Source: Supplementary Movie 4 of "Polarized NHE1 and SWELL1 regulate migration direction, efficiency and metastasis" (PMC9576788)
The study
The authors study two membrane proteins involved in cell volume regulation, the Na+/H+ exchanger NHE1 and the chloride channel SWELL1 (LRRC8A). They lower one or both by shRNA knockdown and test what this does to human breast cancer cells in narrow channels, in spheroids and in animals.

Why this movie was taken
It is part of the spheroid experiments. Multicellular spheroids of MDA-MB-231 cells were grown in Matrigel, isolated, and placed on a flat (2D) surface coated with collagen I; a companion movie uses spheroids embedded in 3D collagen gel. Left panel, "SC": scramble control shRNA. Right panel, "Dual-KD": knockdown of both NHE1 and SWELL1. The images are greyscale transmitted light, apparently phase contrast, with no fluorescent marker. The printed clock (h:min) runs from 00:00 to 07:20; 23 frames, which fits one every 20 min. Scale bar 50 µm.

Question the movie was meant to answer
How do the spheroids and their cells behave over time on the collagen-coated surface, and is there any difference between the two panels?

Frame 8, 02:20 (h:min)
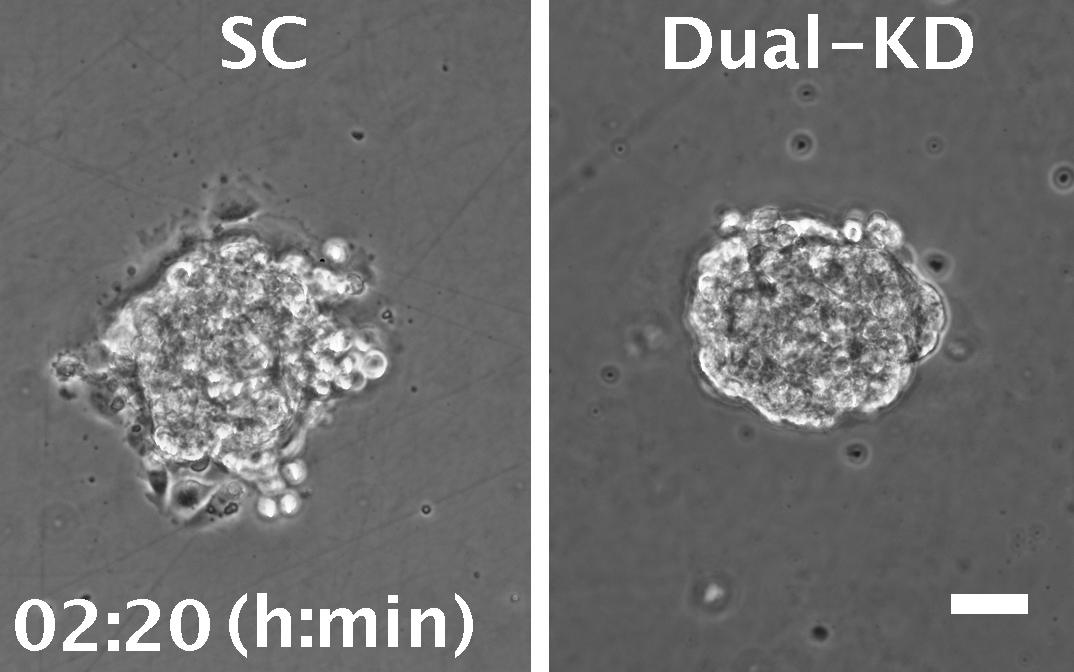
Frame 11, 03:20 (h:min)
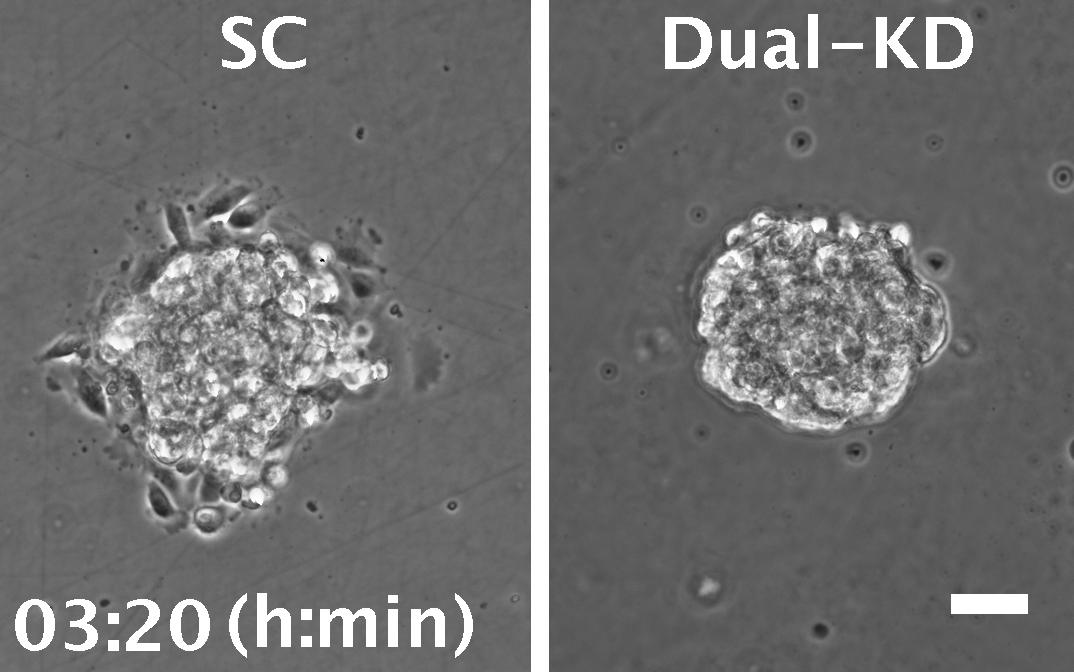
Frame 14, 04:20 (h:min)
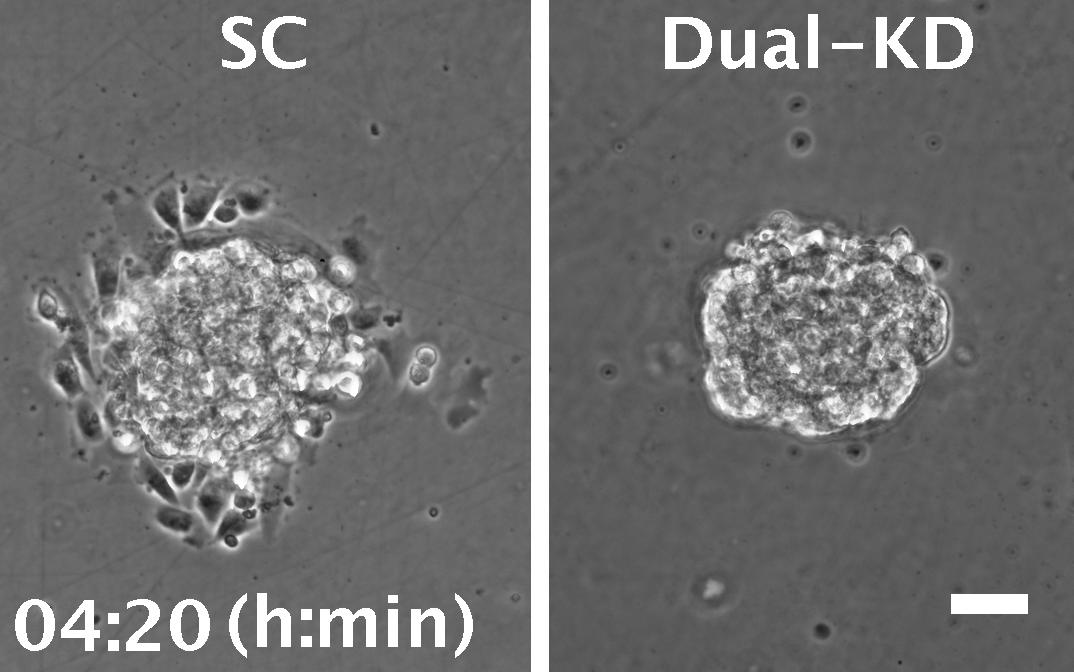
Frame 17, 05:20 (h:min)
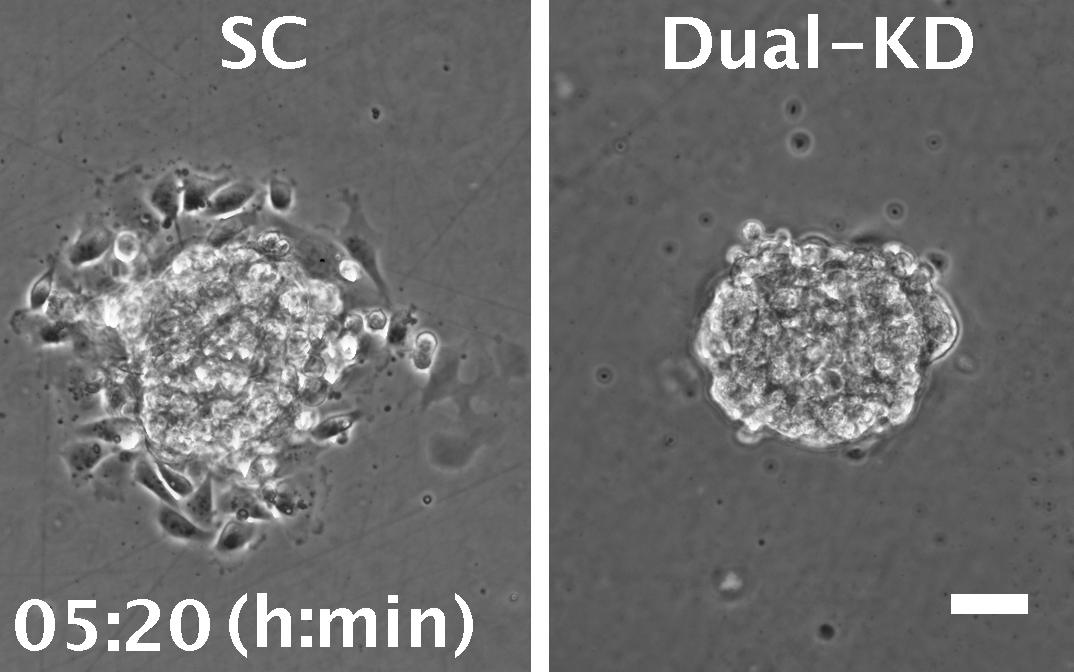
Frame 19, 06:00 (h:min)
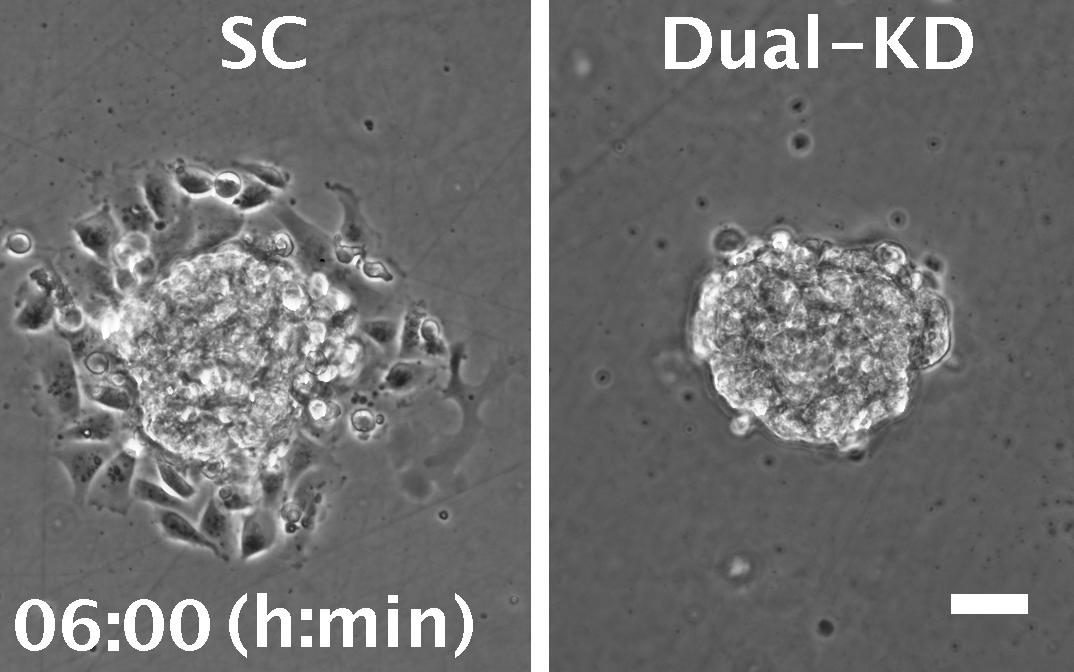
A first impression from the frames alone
The knockdown spheroid may follow the control's release sequence about five hours late, not a different programme. In the frames, control rim cells loosen, single round cells stand out on the aggregate, and the first few dark flattened cells appear on one or two sides by about 01:40-02:20. The knockdown stays smooth and compact for hours. By 06:20-07:20 it shows a similar set: more resolved round surface cells, a few dark flattened cells and a pointed process. Inference: knockdown may lengthen a waiting phase before first grip and leave later steps largely intact. That differs from uniformly slow migration, which would predict early attachment followed by slow spread. Alternatives are late settling, incompletely depleted cells escaping first, and the control's 01:40 focus change making its onset look earlier or sharper.

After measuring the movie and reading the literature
Knockdown spheroids start late, then also spread slower
A clump of breast cancer cells lacking two ion-transport proteins begins shedding cells about five hours late, a delay the authors had already measured in gel, and their gel data with one companion movie suggest the cells are also slower afterwards, so it is probably not just the normal programme running late.

First, what is missing. The claim needs onset-aligned spread on 2D in many spheroids. Movie 4 has one spheroid per condition and only four to eight frames after knockdown onset, so the claim cannot be settled in its own setting. Depletion of the escaped cells cannot be checked either.

The late start is real in this pair. Control rim cells spread by 00:20-01:20 and are clear at 01:40. The double-knockdown spheroid shows a blurred dark patch at about 05:00-05:20 and about three flattened cells plus a process at 07:20. Its footprint leaves baseline about 15 frames after control. Round surface cells are on both aggregates from the start, so they do not mark a stage. Both onsets coincide with focus moving to the substrate. Focus alone cannot make the effect, since one knockdown cell visibly flattens and control cells spread before the refocus, but exact times are unsafe.

'Later steps intact' is not supported. On 2D, aligned knockdown growth is 0.21-0.83 of control depending on the onset frame. Cell counts lean to a deficit: about ten bodies gained in control in seven frames, about three cells in all in knockdown.

Movie 3, in 3D gel for 24 h, can test it for one spheroid each. A pure delay misses the knockdown front by 6-9 µm; reduced speed with a lag of 0-4 h fits to about 1 µm. Aligned to each sector's own onset, median speed is 2.6 µm/h in control and 0.76 in knockdown; 5 of 6 control sectors but 1 of 5 knockdown sectors reach 2.1. Against this, the ranges overlap, one knockdown sector is unusable, and sectors of one spheroid are not independent. The knockdown is relatively slowest in the first 5 h, so delay is part of the effect.

The paper had already split the two steps in 3D: first dissociation roughly 2.2 against 6.8 h, a gap close to the one here, and later velocity roughly 11.5 against 3.7 µm/h (read by eye). Its text names both. Supplementary Fig. 4 repeats the delay with inhibitors in SUM159 cells. What remains new is only the size of the delay in one unquantified 2D pair.

Seen: late onset in both movies and a slow 3D front. Inferred: slower later spread on 2D. Untested: the cause. One small lead is that the knockdown aggregate slides about 19 µm and back until frame 17, then holds. Weak grip would fit NHE1's proposed support of integrin-collagen bonds in melanoma, but late settling fits as well. I score it low.

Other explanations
1. Pure delay with later steps intact on 2D (about 10%). For: a 15-16 frame shift fits tolerably; latest-onset ratios approach control. Against: about 3 knockdown cells at 07:20, 2 h or more after the first dark patch, while control gained about 10 bodies between frames 5 and 12; pure delay fails in 3D; Fig. 1i-k.

2. Focus change makes both onsets (about 10% as main cause; likely shifts exact times). For: both panels sharpen on the substrate at the claimed onset. Against: control cells spread before its refocus; one knockdown cell goes from round to flat between frames 19 and 20.

3. Late settling or weak anchoring of this one knockdown spheroid (about 25% as a contributor). For: the aggregate slides until about frame 17. Against: the delay is also plotted in gel, where settling does not apply (Fig. 1h, n=51).

4. Escape by incompletely depleted cells: not testable, no stain.

5. Spheroid-to-spheroid variation: not testable in Movie 4. Fig. 1h ranges overlap (some knockdown spheroids release by 2-4 h), so one pair cannot fix the size of the delay.

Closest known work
NEAREST: PMC9576788 (source, opened). Same cells, same knockdown; late first release and slow later migration both reported in 3D. Left as new: only that the 2D pair shows a similar delay, which the authors show as a movie without numbers in what I read.

PMC9646524 (opened): MDA-MB-231 spheroids, first-dissociation time as readout, sped up by viscosity with an NHE1-dependent pathway; TRPV4 inhibition delays it; no dual knockdown.

PMC5304230 (opened): melanoma spheroids; NHE1 overexpression reduces cell-cell adhesion, and NHE1 is said to favour integrin-collagen I bonds. A plausible route to late first grip; different cell type, no SWELL1.

PMC6600467 (not opened, listing only): VRAC dispensable for proliferation and migration in other cell types.

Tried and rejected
Final-hour 2D growth as proof of an intact later phase: ratio swings from 0.21 to 0.83 with the onset frame chosen and overlaps refocusing. First texture front in Movie 3 was too stepped; replaced by an interpolated front at three thresholds. Contiguous-front sectors failed in knockdown: negative or zero slopes because its core is smooth; replaced by outermost-front sectors. A second knockdown aggregate in Movie 3 was viewed; it stays a compact body for many hours with a few loose cells, but text and the frame edge cover it, so it was not counted. Corner texture as focus measure is contaminated by cells late in the control; used only where scratches are also visible. Core centroid is unreliable in control. First dark-area count included debris; replaced by a size-limited count checked by overlay.

